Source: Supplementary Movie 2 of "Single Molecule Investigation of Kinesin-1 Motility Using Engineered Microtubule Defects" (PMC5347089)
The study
The authors join differently labelled microtubules end to end (annealing) in vitro, so that each colour junction is a visible, engineered defect site, and study how kinesin-1 motors behave there. No cells are present: tubulin is purified from pig brain, and the motor is a recombinant, truncated, GFP-tagged kinesin-1 (K560) moving with ATP.

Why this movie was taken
It is a representative raw image sequence of a single motor on an annealed microtubule fixed to a coverslip. Blue is GFP-kinesin (TIRF imaging); green is microtubule segments labelled with rhodamine; red is segments labelled with DyLight 649. Red-green junctions are the observable annealed sites; junctions between same-coloured segments cannot be seen. Arrows, where shown, indicate the motor's motility. Single panel, 110 frames. Scale bar 1 µm. The frame interval, the type of annealed site and the microtubule's polarity are not stated for this movie.

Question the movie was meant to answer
What does a single kinesin do as it moves along the microtubule and meets an annealed site?

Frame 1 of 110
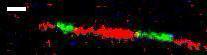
The track here is a single composite microtubule made of shorter microtubules that annealed end to end, and it is waiting for a motor to walk it. Rhodamine and DyLight 649 segments alternate along roughly 9 µm, giving four visible junctions; further joins between like-labelled segments could be hidden, for instance within the long central DyLight stretch. Both labels overlap at one junction beside that stretch, but optical blur far exceeds the size of a lattice defect, so its structure cannot be read here.

From other work, a kinesin-1 dimer steps its two heads alternately from one tubulin dimer to the next, 8 nm per ATP, usually following one protofilament toward the plus end. Annealed ends may leave gaps, or join lattices with different protofilament numbers, so a motor could lose its next binding site. It might then pass, pause or detach, and this experiment tests which.

No run can be identified yet. A faint GFP signal lies at the far end of the second rhodamine segment, near its junction with the last DyLight segment. It may be a bound K560 motor, but a similar spot lies off the track, probably motor stuck to glass or background. One frame shows neither movement nor microtubule polarity.

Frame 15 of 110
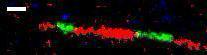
No motor is processively walking this microtubule yet; K560 seems only to be contacting the surface around it. The faint GFP signal at the end of the second rhodamine segment is gone by frame 2, and no spot appears farther along the track in either direction. It could have been a motor that bound briefly and released, one whose GFP bleached, or background, so its loss cannot be counted as detachment caused by the junction.

The frame 1 off-track spot fades by frames 4–5. Another GFP signal, more than a micrometre from the track, keeps returning to one place between frames 4 and 15, dimming or vanishing for a frame at a time. It is probably motor stuck to the glass, either blinking or repeatedly rebinding.

At frame 15 a spot appears about 0.6 µm to the side of the first rhodamine segment. If the GFP and microtubule channels are in register, that is too far for a motor on this lattice, but their registration has not been shown, so I cannot yet exclude binding. The segments and junctions stay fixed, leaving the track intact and still untested.

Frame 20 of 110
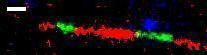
K560 is landing beside the second rhodamine segment, but a run is not established. Faint GFP appears there by frame 18. At frame 19 two weak spots coexist about 0.6 µm apart, and at frame 20 a much brighter signal sits at the one nearer the two-label junction, while the other has faded. Because both were present together, the apparent shift toward that junction is better read as separate binding events than as one motor walking. The brightening could be a fresh landing, more than one motor, or a motor settling deeper into the TIRF field.

The spot beside the first rhodamine segment strengthens at frame 16 and is gone at frame 17, a brief contact without travel. Both signals sit 0.5–0.7 µm to the same side of the track, so the GFP channel may be misaligned with the microtubule channels, which would put these motors on the lattice. Continued movement along the track would support that.

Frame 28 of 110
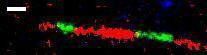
K560 still makes only a short-lived contact here, so no motor has yet clearly tested a junction. The GFP signal beside the second rhodamine segment stays bright from frame 20 to 22, creeping perhaps 0.15 µm away from the two-label junction, then dims sharply at frame 23 and lies about 0.4 µm farther the same way at frame 24. By frame 25 it is barely above background, and only weak flickers follow nearby to frame 27.

If one motor made this move, it walked away from the two-label junction, and since kinesin-1 normally walks only toward the plus end, that end would lie toward the last DyLight segment. However, a second weak spot already lay near the frame 24 position at frame 21, so two molecules could also explain it.

The signal fades short of the last junction, by detachment or bleaching, so its loss cannot be blamed on that site. A new spot at frames 27–28 lies well over a micrometre off the track, probably motor touching the glass.

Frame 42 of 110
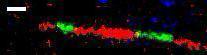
K560 is still contacting the surface without walking this microtubule, so no junction has been tested. The one lasting GFP signal, the off-track spot first seen at frames 27–28, stays in place through frame 42, more than a micrometre from the track. It is probably a motor or small aggregate stuck to the glass, where it cannot use ATP to travel along this lattice. Its survival hints that brief signals elsewhere end by release rather than bleaching, although an aggregate would carry more GFP and outlast a single dimer.

Beside the second rhodamine segment, a spot appears at frame 33, about 0.5 µm to the same side as earlier contacts, and is gone by frame 35. That repeated offset remains compatible with channel misalignment. Several weak spots follow at frames 40–42, scattered roughly 0.6–0.9 µm from the track. They form no single path, so they are more likely separate contacts or noise than a run.

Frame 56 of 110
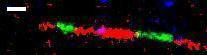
K560 makes another contact without starting a run. GFP is absent from the image of the central DyLight stretch at frame 51, appears faintly at frame 54, is nearly gone at frame 55 and is clearly brighter at frame 56, overlapping the lattice. Its position changes by no more than about 0.1 µm, so nothing here shows stepping or direction. It sits well over a micrometre from either visible junction, where the DyLight segment goes from thin and dim to thick and bright.

Overlap does not prove this motor is on the lattice. Through frame 56, most GFP spots near the microtubule lie in a band about 0.6–0.8 µm to one side of it, including those beside both rhodamine segments. Random sticking to glass should not favour one side, so the GFP channel is probably shifted and that band is the real track. The overlapping spot would then be motor touching the glass next to it.

A further contact in the band, beside the start of the DyLight stretch, flickers at frames 43–49 and vanishes without travelling. The glass-bound signal persists.

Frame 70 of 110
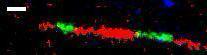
A K560 motor has probably made a short walk along the early part of the central DyLight stretch, the first convincing movement here. Its GFP appears at frame 62, about 0.5 µm past the junction with the first rhodamine segment, advances in every frame through 66 and is gone at 67. It covers about 0.6 µm parallel to the microtubule, roughly 20 steps of 8 nm per frame, toward the two-label junction. Several consecutive moves along one line are hard to explain by separate contacts with the glass, and they put the plus end toward that junction. The path lies about 0.6 µm to the side of the lattice, in the band where most contacts occur, so the channels are probably misaligned.

The signal is lost about 2 µm short of the two-label junction, by release or bleaching, so no visible annealed site was tested.

The spot overlapping the DyLight stretch at frames 56–57 is gone by frame 58 without travelling. At frame 70 GFP overlaps the second rhodamine segment; given the probable offset, it may be motor on the glass rather than on the lattice.

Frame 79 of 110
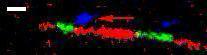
A K560 motor has probably landed on the central DyLight stretch, about 0.5 µm from its junction with the first rhodamine segment and close to where the short walk of frames 62–66 began. Its GFP is absent at frames 77–78 and very bright at frame 79, so it bound from solution rather than walking in. The authors' arrow has its tip at this motor, marking it as the one to follow; movement itself is not yet visible. The signal is larger and brighter than that of the earlier walker, so more than one motor is possible.

It sits about 0.6 µm to the side of the track, the same offset as the earlier walk and most contacts, which again favours channel misalignment over binding to glass. The signal overlapping the second rhodamine segment at frame 70 was gone by frame 71.

Another K560 contact, similarly offset, stays beside the second rhodamine segment from frame 74 to 79 without clear travel, perhaps paused or stuck. Weaker signals recurred near the same place at frames 18–51. The long-lasting glass-bound signal disappears by frame 73, through release or bleaching.

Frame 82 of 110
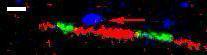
A K560 motor is now walking, the clearest run so far, and it is heading away from the first rhodamine segment toward the two-label junction. Its GFP advances in the same direction in each frame, by about 0.4 µm in total from frame 79 to 82, parallel to the lattice. At 8 nm per ATP, that is roughly 50 steps, and it puts the plus end toward the two-label junction. The arrow moves along with the motor and keeps its tip on it, so the shaft points back against the run.

The direction matches the short walk at frames 62–66 and the possible shift at frames 23–24, as expected for motors sharing one track of one polarity. The signal lengthens forward at frame 82, perhaps from faster movement, brighter GFP or a second motor.

No visible junction has been met. The two-label one is still over 2 µm ahead, though the motor is nearing the thin-to-thick DyLight transition, a possible hidden join. The contact beside the second rhodamine segment barely moves, so it is probably paused or stuck.

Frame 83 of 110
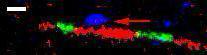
The K560 motor is still walking toward the two-label junction, and its run has now brought it alongside the place where the central DyLight stretch changes from thin to thick. The centre of its GFP signal moves about 0.2 µm in this one frame, roughly 25 steps of 8 nm, compared with an average near 0.13 µm per frame from frame 79 to 82. The difference is within what a broad spot can resolve, so I would call it steady stepping rather than acceleration. There is no sign yet of a pause or release there, but whether that spot is a hidden join remains a guess.

The leading edge advances farther than the trailing edge, so the signal stretches along the track. Motion during the exposure could do this, as could a second motor stepping ahead.

The contact beside the second rhodamine segment stays put while this motor travels, which supports its being paused or stuck. The two-label junction is still about 2 µm ahead and untested.

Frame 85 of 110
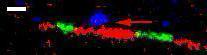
The K560 motor is still bound alongside the thin-to-thick part of the central DyLight stretch, but its advance may have slowed. The centre of its GFP signal moves only about 0.1 µm per frame toward the two-label junction, and most of that comes from the trailing edge catching up while the leading edge barely moves.

One motor taking fewer steps could do this. If two motors were present, release or bleaching of the rear one would also shift the centre forward without any stepping. A hidden join here could hinder stepping, but a spot this broad can be placed only to about 0.06 µm, as the jitter of the earlier glass-bound signal showed, so two short advances cannot separate a pause from ordinary variation.

The contact beside the second rhodamine segment dims at frame 84 and returns near the same place at frame 85, suggesting GFP blinking or rebinding rather than a walk. The two-label junction remains about 2 µm ahead and untested.

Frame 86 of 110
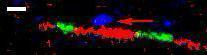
The K560 motor is advancing again, so whatever slowed it at frames 84–85 did not hold it. The leading and trailing edges of its GFP signal both move toward the two-label junction, carrying the centre about 0.2 µm in this frame, or roughly 20–25 steps of 8 nm. Because the leading edge now moves too, release or bleaching of a rear motor cannot explain this shift by itself, although a second motor is not excluded.

Staying bound past the thin-to-thick DyLight transition means that, if a join is hidden there, it caused at most a brief delay and no release. The slowing could equally have been ordinary variation in stepping or in locating a broad spot.

The contact beside the second rhodamine segment shifts only about 0.1 µm the same way, too little to call walking. The two-label junction is still about 1.9 µm ahead and untested.

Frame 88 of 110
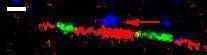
The K560 motor keeps walking toward the two-label junction, with no sign of stopping over the thick DyLight stretch. The centre of its GFP signal advances about 0.2 µm in each of the two frames, close to 50 steps of 8 nm in all. The earlier slowing therefore looks brief, whether it came from a hidden defect, chance variation in stepping or error in locating the broad spot.

The run now spans about 1.4 µm since frame 79. In other work, kinesin-1 runs average about 1 µm [PMC4453223], so detachment soon would be unremarkable even on intact lattice. The signal becomes slightly more compact as its trailing edge catches up; this gives no evidence of two motors separating, though neighbours moving together remain possible.

The contact beside the second rhodamine segment dims and then returns to its previous place, which supports a stuck or rebinding motor. The two-label junction is still about 1.5 µm ahead and untested.

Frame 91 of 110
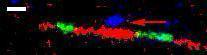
The K560 motor is still bound and heading for the two-label junction, but it has advanced more slowly over the thick DyLight stretch. The centre of its GFP signal gains only about 0.25 µm in three frames, roughly 10 steps of 8 nm per frame, about half its rate at frames 86–88. Chance variation in stepping, or a hidden like-labelled join, could do this. The visible junction appears about 1.2 µm ahead, so it is an unlikely cause, although an unknown channel offset along the track could put the motor somewhat closer.

The signal lengthens at frames 89–90 as its leading edge moves first, and the trailing edge catches up at frame 91. Two closely spaced motors could do this, but so could noise in a broad spot.

The contact beside the second rhodamine segment weakens, perhaps releasing or bleaching, although the arrow now partly covers it. GFP newly overlapping that segment at frame 91 is probably a separate brief contact; given the channel offset, it may not be on the lattice.

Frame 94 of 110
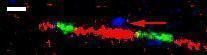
The K560 motor stays bound and its advance over the thick DyLight stretch is still slow, perhaps pausing at this frame. The centre of its GFP signal gains about 0.25 µm toward the two-label junction by frame 93, as both edges of the signal move forward, and then makes no measurable advance at frame 94. One frame without progress is within what an error of about 0.06 µm in locating the spot can produce, so a true stall is not established.

At frame 94 the signal shrinks from both ends and loses about half its total GFP. Bleaching of one GFP in the dimer, loss of one of two motors, or a shift in TIRF depth could do that without any change in stepping. A hidden join or a chance pause remains possible; the two-label junction appears about 1 µm ahead.

The long-held contact beside the second rhodamine segment is gone by frame 92, through release or bleaching. GFP flickers on that segment's opposite side and is clearest at frame 94; given the usual offset, it is probably motor touching the glass.

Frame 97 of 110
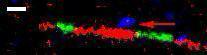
The K560 motor is walking toward the two-label junction at its usual pace again, so the slow spell at frames 89–94 did not end the run. The centre of its GFP signal gains under 0.1 µm at frame 95, then about 0.15 µm and just under 0.2 µm in the next two frames, roughly 20 steps of 8 nm per frame. A hidden join or chance could explain the slow spell. In other work, kinesin-1 occasionally shows periods of little movement even on a nearly empty microtubule [PMC6139881]. The run is now more than 2 µm long.

The signal was compact while the motor was slow and lengthens as it speeds up. Motion during the exposure would do that, but brighter GFP or a second motor is not excluded. The junction now appears about 0.6 µm ahead, near enough that an unknown channel offset along the track makes arrival hard to time.

The GFP contact beside the second rhodamine segment is gone by frame 95. A new one appears by the last DyLight segment at frame 96 and stays without clear travel, probably a separate brief contact.

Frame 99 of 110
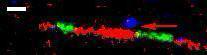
The K560 motor keeps walking as it nears the two-label junction. The centre of its GFP signal gains about 0.25 µm over these two frames, roughly 15 steps of 8 nm per frame, which is its average pace for the whole run since frame 79. At frame 98 mainly the trailing edge catches up, and at frame 99 both edges advance, bringing the leading edge level with the junction. The centre still lies about 0.35 µm short of it.

There is thus no sign yet that the annealed site hinders stepping. A missing or shifted binding site should act only when the heads reach it, within nanometres, and the centre of the signal marks the motor better than its blurred front does. The unknown channel offset along the track still leaves the moment of arrival uncertain.

The contact by the last DyLight segment dims without travelling, so it is probably not a run.

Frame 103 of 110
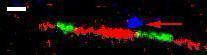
The K560 motor has probably paused at or very near the two-label junction without letting go. The centre of its GFP signal gains about 0.2 µm over these four frames, nearly all by frame 101, then changes only about 0.04 µm through frame 103, where its average pace would have carried it nearly 0.25 µm. The authors' arrow, which tracks the motor, also stops at frames 101–103. The centre now lies about 0.15 µm short of the junction, too close to separate given the unknown channel offset.

If it has arrived, its leading head may be searching for a binding site that is missing or shifted where the ends annealed. That remains a guess, because kinesin can also pause by chance.

The signal stretches forward at frame 101, shrinks at 102 and broadens again at 103 without net advance, so motion blur does not explain its shape reliably; noise or a second motor could. The contact by the last DyLight segment is gone by frame 101.

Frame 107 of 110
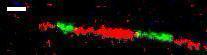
The K560 motor's run has ended at or very near the two-label junction, probably by release after a pause of a few frames. Its GFP dims and shrinks in place at frame 104, its centre still about 0.15 µm short of the junction, and is gone by frame 105. No spot appears on the rhodamine segment beyond through frame 107, so there is no evidence of crossing. From frame 101 to 104 it gained only about 0.04 µm, against some 0.35 µm expected at its average pace, a clearer halt than any slow spell earlier in the run.

A head that cannot find its next site would leave the dimer waiting on the lattice, with more time to let go; that mechanism is a guess. The dimming before loss could be release partway through an exposure, but also stepwise bleaching of the dimer's two GFPs or departure of one of two motors.

The run covered about 2.6 µm, so chance detachment is also plausible. This single event fits pause-then-detach at an annealed site but cannot prove the junction caused it.

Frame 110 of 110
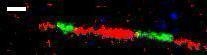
K560 makes only fresh, brief contacts as the movie ends, and the motor that walked to the two-label junction has not reappeared there or on a continuous path beyond it. A new GFP signal appears faintly beside the second rhodamine segment at frame 108 and brightens nearly in place at frame 109, at about the usual sideways offset and roughly 1.5 µm past the junction. With three blank frames in between, it is probably another motor from solution rather than the first one crossing. It lies where a stationary contact sat at frames 74–91, so this spot may favour binding, for instance at a hidden defect or a sticky patch of glass.

At frame 110 the brightest spot lies about 0.55 µm away, but obliquely away from the lattice, with a fainter spot left nearer the track. A walking kinesin would keep parallel to the microtubule, so these are probably separate contacts with the glass or loosely held motor.

The movie therefore offers one run that reaches a visible junction: about 2.6 µm of stepping at a variable pace, then a pause and loss near an annealed site. Release there is likely, but bleaching and chance detachment remain possible.

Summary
K560 is a two-headed motor that steps along tubulin, 8 nm per ATP, toward the plus end; here its track is a fixed microtubule of rhodamine and DyLight 649 segments annealed end to end. For most of frames 1–78, GFP-kinesin made brief contacts. The exception was a short walk at frames 62–66, about 0.6 µm along the early DyLight stretch, lost well before any visible junction ahead. At frame 79 a brighter motor signal, possibly more than one motor, landed near the same place. It walked the same way, toward the two-label junction, at about 0.12 µm per frame on average, with slower spells at frames 84–85 and 89–94 that are hard to tell from chance. It halted near the junction at frames 101–103, dimmed at 104 and was gone by 105, after about 2.6 µm. The shared direction implies that the plus end lies that way. Both walks, and most other contacts, lay about 0.6 µm to one side of the lattice image, so the GFP channel is probably misaligned. Later GFP signals were probably separate contacts.

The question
The movie answers partly. One motor walked processively (frames 79–101), apparently paused at or very near the visible annealed site (101–104), then disappeared by 105, with no sign of crossing by frame 107. The authors' caption calls this dissociation at an annealed site; in their companion movie another motor stays visible across one, so loss is not the only outcome. Pause then detachment fits a missing or shifted binding site. It does not show that the junction caused either step: kinesin-1 can slow or pause by itself [PMC6139881], its runs average about 1 µm [PMC4453223], so a 2.6 µm run could end by chance, and bleaching could remove its signal. The unmeasured channel offset along the track leaves arrival uncertain. One event cannot give a frequency, and without a frame interval, pause duration and speed in real time remain unknown.

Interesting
First, the two walks began within about 0.1 µm of each other, roughly 0.5 µm past the first rhodamine junction, and went the same way. One ended over intact-looking DyLight lattice and the other near the junction. That contrast shows why detachment at a defect must be compared with ordinary detachment; many runs, with channels registered by multicolour beads, would do it.

Second, the DyLight stretch changes from thin to thick, and both labels overlap at the two-label junction. Some lattice may therefore be bundled or overlapping side by side, letting a motor switch tracks instead of meeting a gap. The labelling difference is clear; the structure is a guess. Electron microscopy of the same microtubules could test it.

Third, one GFP contact stayed beside the second rhodamine segment from frame 74 to 91 while the other motor walked, and contacts appeared near the same place at frames 18–51 (mostly weak) and at 108–109. It could be a defect that traps motors, an inactive motor replaced by others, or a sticky patch of glass; I cannot choose. Motors selected for activity, better-blocked glass and measured bleaching rates would help separate these.

